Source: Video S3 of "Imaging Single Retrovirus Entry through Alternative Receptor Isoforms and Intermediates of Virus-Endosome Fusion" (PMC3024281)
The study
The authors label retrovirus particles carrying the avian sarcoma and leukosis virus envelope protein EnvA and follow them singly in living CV-1 cells engineered to express one of two forms of the receptor TVA: transmembrane (TVA950) or lipid-anchored (TVA800). They study uptake and fusion with endosomes, which needs acidic pH.

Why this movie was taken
It is an example of tracking one double-labelled particle. The matching figure uses cells with high TVA950. Viruses were bound in the cold, then the cells were warmed to 37°C. Red is DiD, a lipid dye in the viral membrane; green is NC-eGFP, a diffusible marker inside the virus core; a spot with both looks orange or yellow. Blue is Hoechst-33342, cell nuclei. Single panel. The clock (top right, time after warming) runs from 0 to about 5 min 24 s over 295 frames, about 1.1 s apart. The X and Y axis arrows mark roughly 5 to 6 µm (labels hard to read).

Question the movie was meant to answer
How do the position and the red and green signals of a double-labelled particle behave over time?

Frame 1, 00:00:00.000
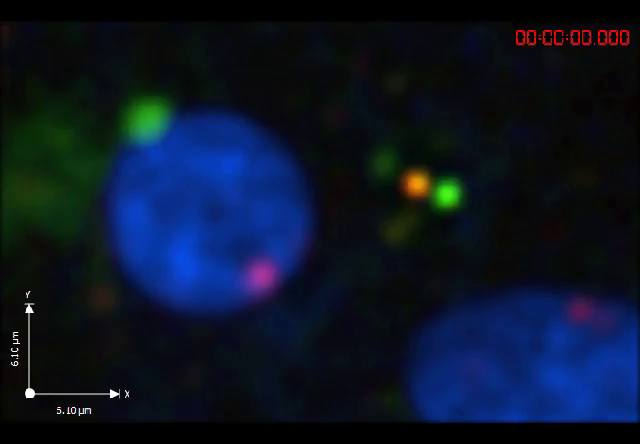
The system is a retrovirus particle entering a CV-1 cell that displays the receptor TVA. The particle's membrane carries EnvA and the lipid dye DiD, and its interior holds NC-eGFP, free to diffuse out once a pore opens. In earlier work on this virus, TVA binding primes EnvA, the cell takes the particle up by endocytosis, and endosomal acid then drives fusion. Lipid mixing would let DiD spread into the endosome membrane, while a fusion pore would release NC-eGFP into the cytosol, so the two losses can be told apart. Cold binding holds particles at the surface, and warming lets uptake start together.

At time zero one particle carries both labels in a single compact spot about 6 µm from the nearer nucleus, so its envelope and contents are still together. Beside it sits a particle with NC-eGFP but little DiD, probably one that was poorly dye-labelled rather than one that has already fused. DiD-only spots overlie both nuclei and are probably particles or dye-bearing vesicles above or below them. The large NC-eGFP body at one nuclear edge is too big for a single virion and may be an aggregate. The plasma membrane is unlabelled, so surface and endosome cannot be distinguished yet; motion will be the clue.

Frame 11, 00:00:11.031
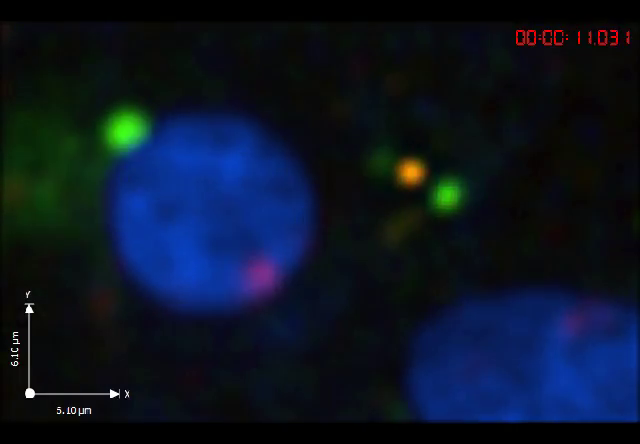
The double-labelled particle stays intact and wanders slowly, with no sign yet of fusion. DiD and NC-eGFP remain together in one compact spot, so neither dye spread nor loss of core contents is visible. The particle shifts first toward the nearer nucleus, then partly back and sideways, ending about 0.7 µm from its start. Its NC-eGFP neighbour hardly moves, so the pair separates and cell or stage drift cannot explain the motion. The two were therefore close but not firmly joined. This halting path fits a receptor-bound particle moving within the plasma membrane, or a newly formed endocytic vesicle in crowded cytoplasm. It lacks the long, straight run expected of sustained microtubule transport, but cannot settle whether uptake has occurred.

The large NC-eGFP body also moves, irregularly, about 1.3 µm along and away from the nuclear rim. Its apparent size and brightness vary, probably with focus, so size is weaker evidence for an aggregate than I suggested.

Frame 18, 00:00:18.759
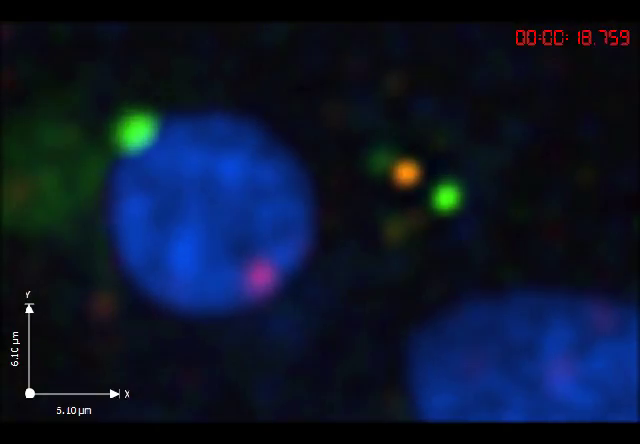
The double-labelled particle remains unfused and almost stalled, creeping about 0.25 µm toward the nearer nucleus over nearly 8 seconds. Its DiD and NC-eGFP stay together in one compact spot, and small shifts in their balance are no larger than frame-to-frame flicker. The NC-eGFP neighbour also holds its place. Such confinement suits a tethered surface particle or a vesicle caught in crowded cytoplasm.

Elsewhere, cargo is more mobile. Over the second nucleus, the faint DiD signal appears to resolve into two: one spot stays near the original site while the other travels roughly 3 µm in about 4 seconds, then stops. That speed, near 0.7 µm/s, and the run-then-pause pattern suggest motor-driven transport of a dye-bearing vesicle, probably along microtubules, passing above or below the nucleus. The signal is weak, so focus changes could mimic part of this.

The large NC-eGFP body shifts about 0.6 µm back toward the first nucleus and overlaps its rim, which favours irregular local movement over sustained transport.

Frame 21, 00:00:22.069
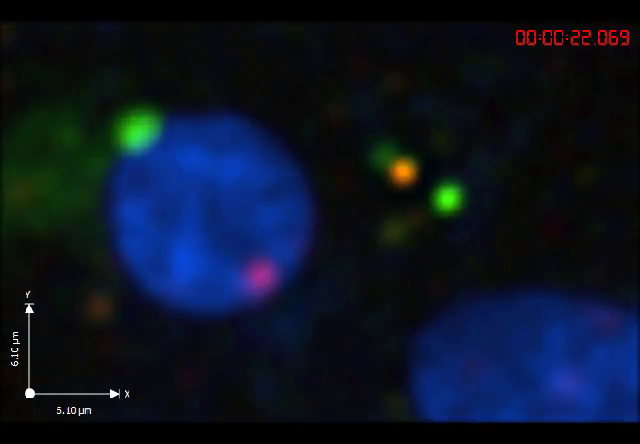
The double-labelled particle remains unfused and confined, creeping only about 0.2 µm toward the nearer nucleus in 3.3 seconds. DiD and NC-eGFP still share one compact spot of nearly steady brightness, so the core contents show no sign of escaping. The NC-eGFP neighbour barely moves, so the gap between them widens only slightly. This slow creep continues the previous interval's and fits either a tethered surface particle or a hindered vesicle.

The particle now almost touches a dim NC-eGFP patch on its nuclear side. That patch is unlikely to be released contents: it was already there, the particle has not dimmed to match, and freed protein should spread through the cytosol within about a second. An out-of-focus particle or cellular autofluorescence is more likely.

The DiD spot over the first nucleus holds its place, and the large NC-eGFP body only jitters. The faint DiD signals over the second nucleus shift by roughly half a micrometre, with no repeat of the earlier fast run.

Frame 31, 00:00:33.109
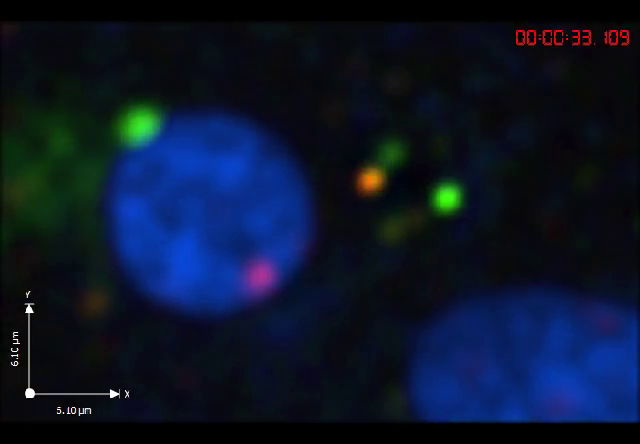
The double-labelled particle switches from confinement to a directed run toward the nearer nucleus, still unfused. It barely moves until about 27.6 s, then travels nearly 2 µm in about 5.5 s, roughly 0.35 µm/s without visible reversal. Its NC-eGFP neighbour stays put, so drift is excluded. That speed and direction suggest an endocytic vesicle engaged by a microtubule motor, probably dynein. This strengthens the case for uptake, though without a membrane marker a short run cannot prove it; actin-driven surface transport is usually slower.

DiD briefly leads NC-eGFP along the path near 30.9 s, then the two largely overlap again. Sequential channel capture of a moving particle could explain this offset, so it is not evidence of content release.

The particle passes the dim NC-eGFP patch and leaves it behind, while the patch shifts about half a micrometre the other way. The patch is therefore a separate object, supporting the earlier view that it is not released core contents.

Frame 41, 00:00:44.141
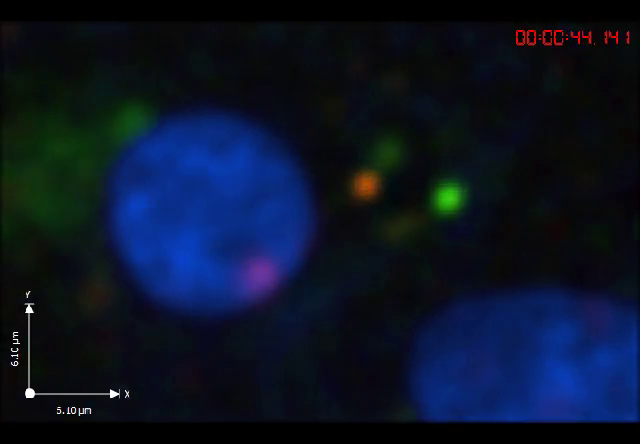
The vesicle-like run ends and the double-labelled particle stalls about 3 µm from the nearer nucleus, while its NC-eGFP weakens before its DiD does. It advances roughly another 0.5 µm in the first 3 seconds, then hovers and slips back about 0.3 µm. The NC-eGFP neighbour stays put, so this is real movement. Run-then-pause behaviour is typical of motor-driven endosomes in other cells, and probably reflects the motor detaching, opposing motors engaging or an obstacle.

Between about 33 and 42 s NC-eGFP falls by roughly a quarter, while DiD in the particle, the neighbour and the DiD spot over the nucleus all hold steady. A focus shift of the whole field cannot explain that. Mild acidification of the virus interior would partly quench eGFP, and a small vertical move of this particle could change the two labels unequally; a partial release is also possible. Only from about 43 s do all the spots dim together and nuclear texture blur, as a focus shift would cause.

The large NC-eGFP body fades, briefly returns as a compact spot close to the neighbour's size, then fades again. My aggregate suggestion is therefore weakened: it may be a single bright particle moving through focus.

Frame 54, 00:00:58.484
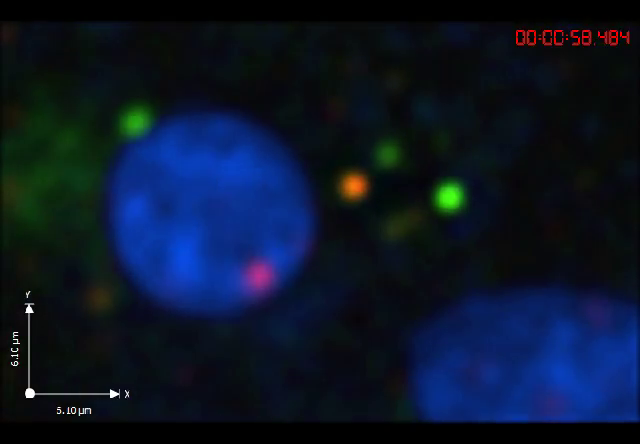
The double-labelled particle resumes a slow, halting approach to the nearer nucleus, ending a little over 2 µm from its edge, and recovers part of its NC-eGFP. It first slips back about 0.4 µm, then from about 46 to 54 s moves a little over 1 µm nucleus-ward, and finally hovers. At roughly 0.15 µm/s, this is much slower than the earlier run. It would suit brief motor engagement with pauses, or a vesicle jostled in crowded cytoplasm; the stationary NC-eGFP neighbour rules out drift.

NC-eGFP is still weak at about 52 s, when the neighbour and the DiD spot over the nucleus have already sharpened, so field focus explains only part of its dimming. It then rises by about half by 57 s, and DiD in the particle brightens less. Protein already released would not return, so the recovered part was not lost through a pore. A small vertical move of the particle, or reversible acid quenching of eGFP inside it, would fit; the balance does not quite regain its starting level.

The NC-eGFP body at the nuclear rim now resolves into one spot near the neighbour's size, further favouring a single particle. The dim NC-eGFP patch also rounds up, so it is probably a weak or out-of-focus particle.

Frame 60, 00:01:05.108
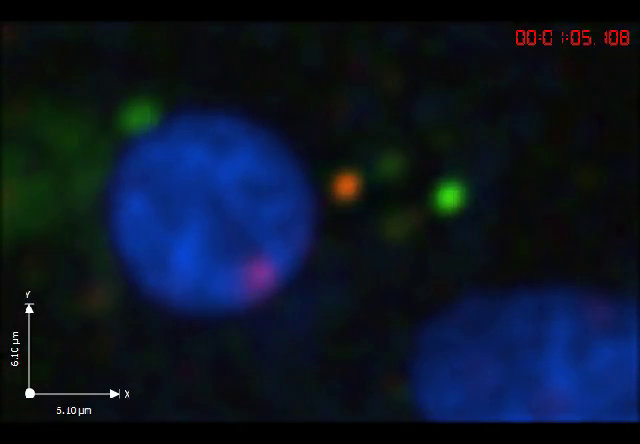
The double-labelled particle stays unfused and nearly stalled, gaining only about 0.4 µm toward the nearer nucleus in 6.6 s. Most of that comes as one small step near 1 min 1 s, with little movement before or after, and it now sits just under 2 µm from the nuclear edge. The NC-eGFP neighbour does not move with it. A vesicle held by weak or intermittent motor engagement in crowded perinuclear cytoplasm would probably behave this way, though tethering without active transport is also possible.

DiD and NC-eGFP still share one compact spot. Both dim late in the interval, but the neighbour, the DiD spot over the nucleus and the particle at the nuclear rim fade or blur together, so a focus shift explains this better than fusion. The slightly redder balance resembles the earlier phase that reversed, so it does not yet indicate loss of core contents or acidification.

The dim NC-eGFP patch shifts about 0.6 µm and fades, again independently of the tracked particle.

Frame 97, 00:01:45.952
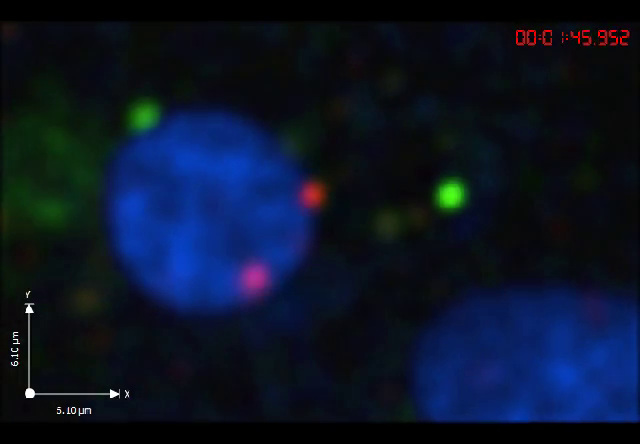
The particle loses more than half of its remaining NC-eGFP relative to DiD as it reaches the nucleus, either by releasing core contents or by acid quenching of eGFP inside an unfused virion. Both labels hold until about 1 min 31 s. NC-eGFP then falls over roughly 12 s while DiD at first stays bright and the neighbour and the DiD spot over the nucleus are sharp, so focus did not cause the onset. Every spot dims in a brief focus dip near 1 min 41 s. By 1 min 46 s the neighbour has fully recovered and DiD is again a compact, though dimmer, spot, but NC-eGFP is only a faint trace.

Freed core protein would dilute invisibly into cytosol, while DiD confined to a small endosome's membrane would still look like one spot. In other work on this envelope with a related core marker, pores in TVA950 cells usually released contents almost at once, whereas unfused particles lost a pH-sensitive core signal gradually (PMC3739801). A fall spread over several seconds therefore suits acidification or a restrictive pore better than a wide one. Recovery would favour quenching, but persistence would not exclude it, since an endosome can stay acidic.

After waiting until about 1 min 20 s, the particle travels a little over 2 µm to the nuclear edge, fastest around the loss. This slow inward motion suits intermittent vesicle transport and strengthens the case for uptake.

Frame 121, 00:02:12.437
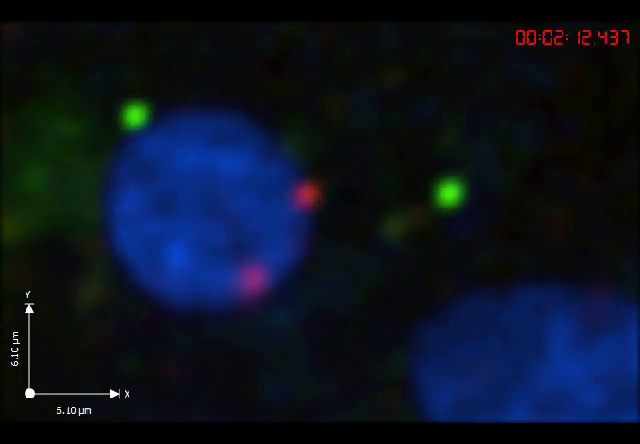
The particle does not recover its lost NC-eGFP, but a faint remainder persists. For 26 s it is mainly a DiD spot at the nuclear edge while the NC-eGFP neighbour stays visible, so neither focus nor general bleaching explains the loss. The NC-eGFP still centred near the DiD spot is weak, roughly a quarter of its starting level relative to DiD, yet it stays above what the empty nuclear rim shows. It could be uncleaved marker held in the core after a partial release, which occurred in about a fifth of particles when fusion was synchronised in TVA950 cells (PMC3349758), or eGFP partly quenched in an endosome that stays acidic. eGFP keeps some fluorescence near pH 6 (PMC4207750), so quenching without fusion would leave such a remainder too.

DiD stays compact, as expected if the dye is confined to a small endosome or still in the virus. Its slight late dimming is shared by the DiD spot over the nucleus. The particle mostly hovers, shifting inward only about 0.4 µm late on, so the vesicle has probably docked or stalled beside the nucleus.

The NC-eGFP particle at the opposite nuclear rim sharpens and brightens by about 2 min, probably by coming into focus, and by the end has shifted about 0.6 µm along and slightly away from the rim.

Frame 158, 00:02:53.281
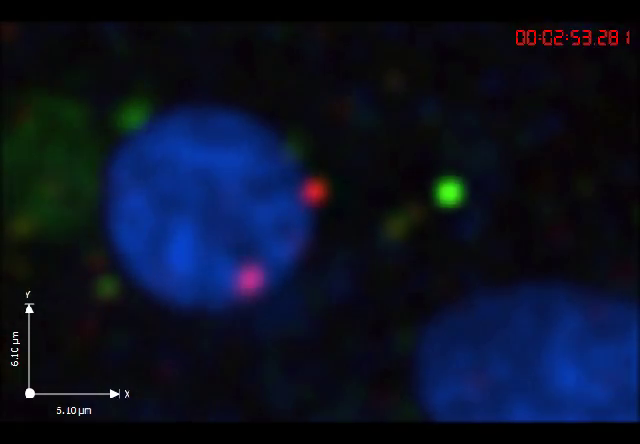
The particle still has not regained its NC-eGFP, and its state looks settled rather than transient. More than a minute after the loss, it persists as a compact DiD spot while its NC-eGFP neighbour stays bright. A faint NC-eGFP remainder, about a fifth of the starting level relative to DiD, still sits with it and is weaker than before but not gone. This fits partial release of core contents with the dye kept in a small endosome's membrane, and equally an unfused virion whose eGFP is quenched in a stably acidic endosome.

The carrier, probably an endosome, stays at the nuclear edge. It dips slightly inward by about 2 min 32 s, then creeps roughly 0.7 µm outward. Such slow reversal suits loose tethering or brief opposing motor activity and weakens my suggestion of firm docking.

The NC-eGFP particle across the nucleus dims and broadens by 2 min 19 s but remains visible, so it has probably left focus rather than fused. A weak spot emerging near the nuclear margin by 2 min 32 s is probably another particle or autofluorescent vesicle entering focus.

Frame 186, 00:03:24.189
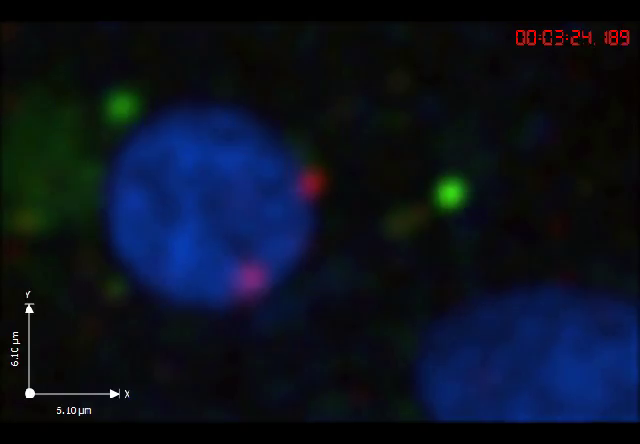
The particle's faint NC-eGFP remainder drops out of sight, leaving only a compact DiD spot at the nuclear edge. The remainder is still present until about 3 min, then is undetectable from about 3 min 5 s. DiD in the particle dims by over a third at the same time, more than the DiD spot over the nucleus does, so the particle has probably also moved vertically out of best focus. When DiD partly recovers near 3 min 14 s, NC-eGFP does not. Further release or deeper acidification could explain that, but so weak a signal may simply have fallen below detection.

The probable endosome slides only about 0.4 µm along the nuclear rim, mostly by 3 min 3 s, then hovers. Loose tethering or crowding would confine it this way; nothing here requires sustained motor transport. Its uneven DiD dimming is partly shared by the spot over the nucleus, and the spot stays compact, so dye spread need not be invoked.

Across the nucleus, the NC-eGFP particle jitters and ends about 0.8 µm farther out. It regains a sharper, brighter spot, which supports the earlier view that it had left focus rather than fused.

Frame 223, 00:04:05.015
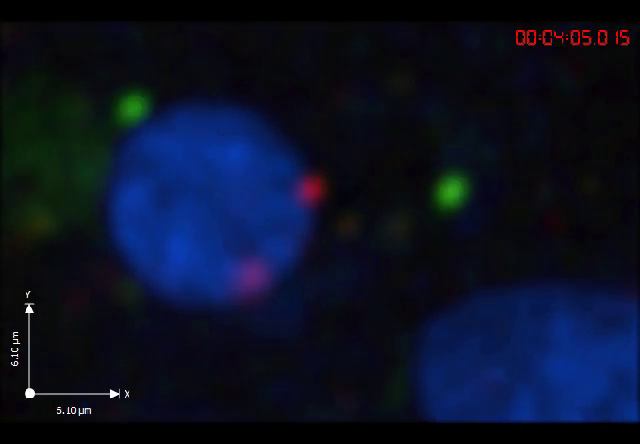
The particle keeps its state: NC-eGFP is undetectable nearly two and a half minutes after the main drop, while DiD stays in one compact spot. Completed content release with dye kept in a small endosome, and stable acid quenching of an unfused virion, both remain possible. DiD brightens again by about 3 min 45 s, so vertical position explains much of its earlier dimming.

The probable endosome slides only about 0.3 µm along the nuclear rim, mostly by 3 min 45 s, and wobbles slightly inward and back. It remains loosely confined, with no new transport run.

The dim mixed-signal patch between particle and neighbour elongates as a weak spot moves back and forth beside its partner. From about 3 min 46 s that spot moves inward roughly 2 µm in 5 s, and by 3 min 52 s it sits about 3 µm closer to the nucleus than its partner. It is probably a weak, perhaps autofluorescent, vesicle carried by a motor; its stepwise displacement makes a focus effect unlikely.

The NC-eGFP particle across the nucleus fades at 3 min 31 s, returns, then shifts roughly 0.6 µm nucleus-ward, again suggesting movement through focus rather than fusion.

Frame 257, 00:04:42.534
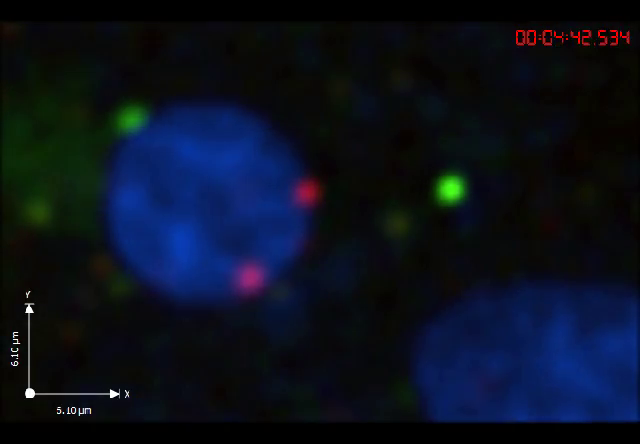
The particle stays mainly a DiD spot at the nuclear edge about three minutes after the drop, but a faint NC-eGFP signal reappears with it between about 4 min 12 s and 4 min 37 s. It is only about a sixth of the starting level relative to DiD. It appears as DiD brightens sharply and goes as DiD dims, so the particle probably comes into better focus and reveals eGFP it had kept. A little marker therefore probably remains in the virus, which fits partial release or an acid-quenched core better than a fully emptied one.

The probable endosome edges outward about 0.3 µm by 4 min 11 s, holds there, then slips roughly 0.5 µm inward after 4 min 38 s, as loose tethering would allow. DiD first brightens along with the neighbour and the DiD spot over the nucleus. It then falls by about a quarter over the last 5 seconds while those two hold steady, probably because the endosome moves vertically over or under the nuclear margin. The spot stays compact, so dye loss is not shown.

The inner weak vesicle reaches the nuclear rim by about 4 min 19 s, then follows it, while its outer partner stays put. The NC-eGFP particle across the nucleus jitters along the rim without losing its contents.

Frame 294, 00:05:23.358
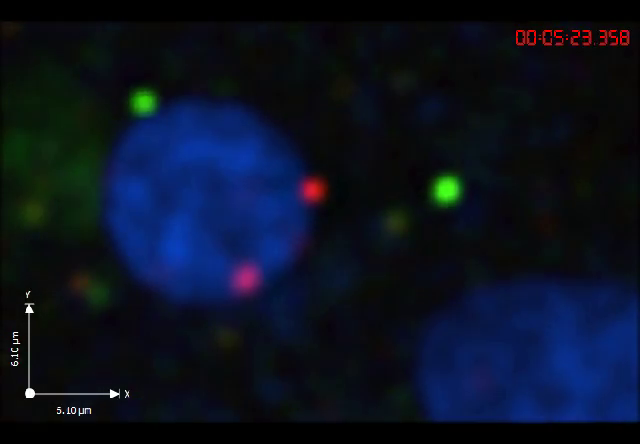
The particle remains a compact DiD spot nearly four minutes after the drop, with NC-eGFP no more than a flicker. The movie therefore records intermittent inward transport, loss of core signal at the nuclear margin, then persistence of the dye-bearing carrier. Core release through a pore in a small endosome and stable acid quenching of an unfused virion both still fit.

The probable endosome slides about 0.4 µm along the rim by 5 min 10 s, slips back, then edges outward by the end, still loosely confined. DiD climbs back to its earlier brightness over the last 40 s, which argues against dye loss and fits the vertical move suggested for the last dimming.

The weak vesicle that had followed the nuclear rim makes a fast run: it leaves the margin at about 4 min 44 s and covers about 3.5 to 4 µm away from the nucleus in just over 3 s, then lingers. That is over 1 µm/s, so a microtubule motor probably carried it, and it shows that transport is active beside the stalled particle.

The NC-eGFP particle across the nucleus moves back and forth, then heads roughly 0.8 µm, mostly outward, after 5 min 2 s and refocuses with its contents intact.

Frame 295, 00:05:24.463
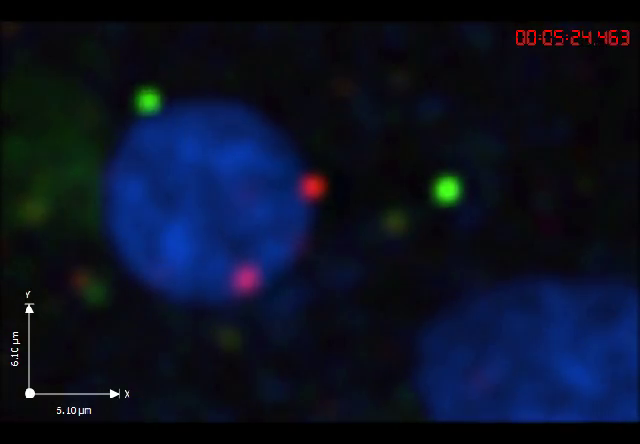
The system does not visibly change state in this last 1.1 seconds. The particle remains a compact DiD spot at the nuclear edge without clear recovery of NC-eGFP, so most of the loss persists to the end of the movie. This frame does not decide between core release through a pore, with the dye kept in a small endosome, and stable acid quenching. The probable endosome shifts only about 0.2 µm along the rim, within its usual jitter, as loose confinement would allow.

The NC-eGFP particle across the nucleus steps about 0.3 µm along the nuclear rim, hardly nearer to or farther from the nucleus, and keeps its contents. The NC-eGFP neighbour and the DiD spot over the nucleus stay put, so that step is the particle's own local movement rather than drift. A single step cannot distinguish a motor's pull from jostling in crowded cytoplasm.

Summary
A retrovirus particle carrying EnvA binds TVA, is taken up, and in earlier work fuses when endosomal acid triggers receptor-primed EnvA. DiD follows its membrane and NC-eGFP its core contents. At 0 s both labels share one spot about 6 µm from the nearer nucleus. The particle lingers until about 28 s, then runs nearly 2 µm nucleus-ward in 5.5 s, probably in an endosome pulled by dynein. NC-eGFP weakens relative to DiD as it stalls, then partly recovers by 57 s. It advances haltingly, with pauses and small reversals, until about 1 min 20 s, then moves a little over 2 µm to the nuclear margin. From about 1 min 31 s to 1 min 43 s NC-eGFP falls to roughly a quarter of its starting level relative to DiD, while DiD stays compact. A faint remainder is visible until about 3 min, disappears as DiD dims, and briefly shows again near 4 min 20 s. The DiD-bearing carrier, loosely confined, remains beside the nucleus until 5 min 24 s. Core release through a fusion pore, perhaps partial, and eGFP quenching in a stably acidic compartment both fit.

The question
The movie answers the descriptive question clearly. The double-labelled particle moves inward intermittently, loses most of its NC-eGFP signal near the nucleus, and keeps its DiD in one compact spot. The frames at 0 and 33 s show both labels during the approach; those at 1 min 46 s, 3 min 24 s and 5 min 24 s show a DiD spot with little or no NC-eGFP. The neighbour's persistent NC-eGFP argues against general bleaching, and focus dips explain only brief shared dimming. The mechanism is only partly answered: without a pH-insensitive core marker or an endosome marker, fusion, acidification and uptake are inferred. Nor can one particle compare the two receptors.

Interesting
First, NC-eGFP falls in stages: an early, partly reversible weakening, a main fall of about 12 s, and a lingering remainder, whereas freed protein should disperse in about one second. In related work, ASLV-A pores released contents almost at once, and unfused particles lost a pH-sensitive core signal gradually (PMC3739801). Gradual acidification, a restrictive pore, or partial release with uncleaved marker retained could each explain it. I am confident the loss is gradual and incomplete at first, not of its cause. Faster imaging with a pH-insensitive core label, and a late ammonium chloride pulse to restore quenched eGFP, would separate these.

Second, the main fall coincides with the fastest stretch of the final approach and arrival at the nuclear margin. Transport might deliver the particle to a more acidic compartment, or the timing may be chance; confidence is low from one event. Nocodazole or dynein inhibition, with endosome markers and many tracked particles, would test this.

Third, the NC-eGFP neighbour stays nearly immobile and keeps its signal throughout. It may be still on the surface, stuck to glass, or lacking functional EnvA; immobile particles that kept their contents were judged probably non-functional in a later study (PMC4065388). I am confident of its behaviour, not the cause. A surface-accessible antibody or quencher, and a z-stack, would show whether it entered.

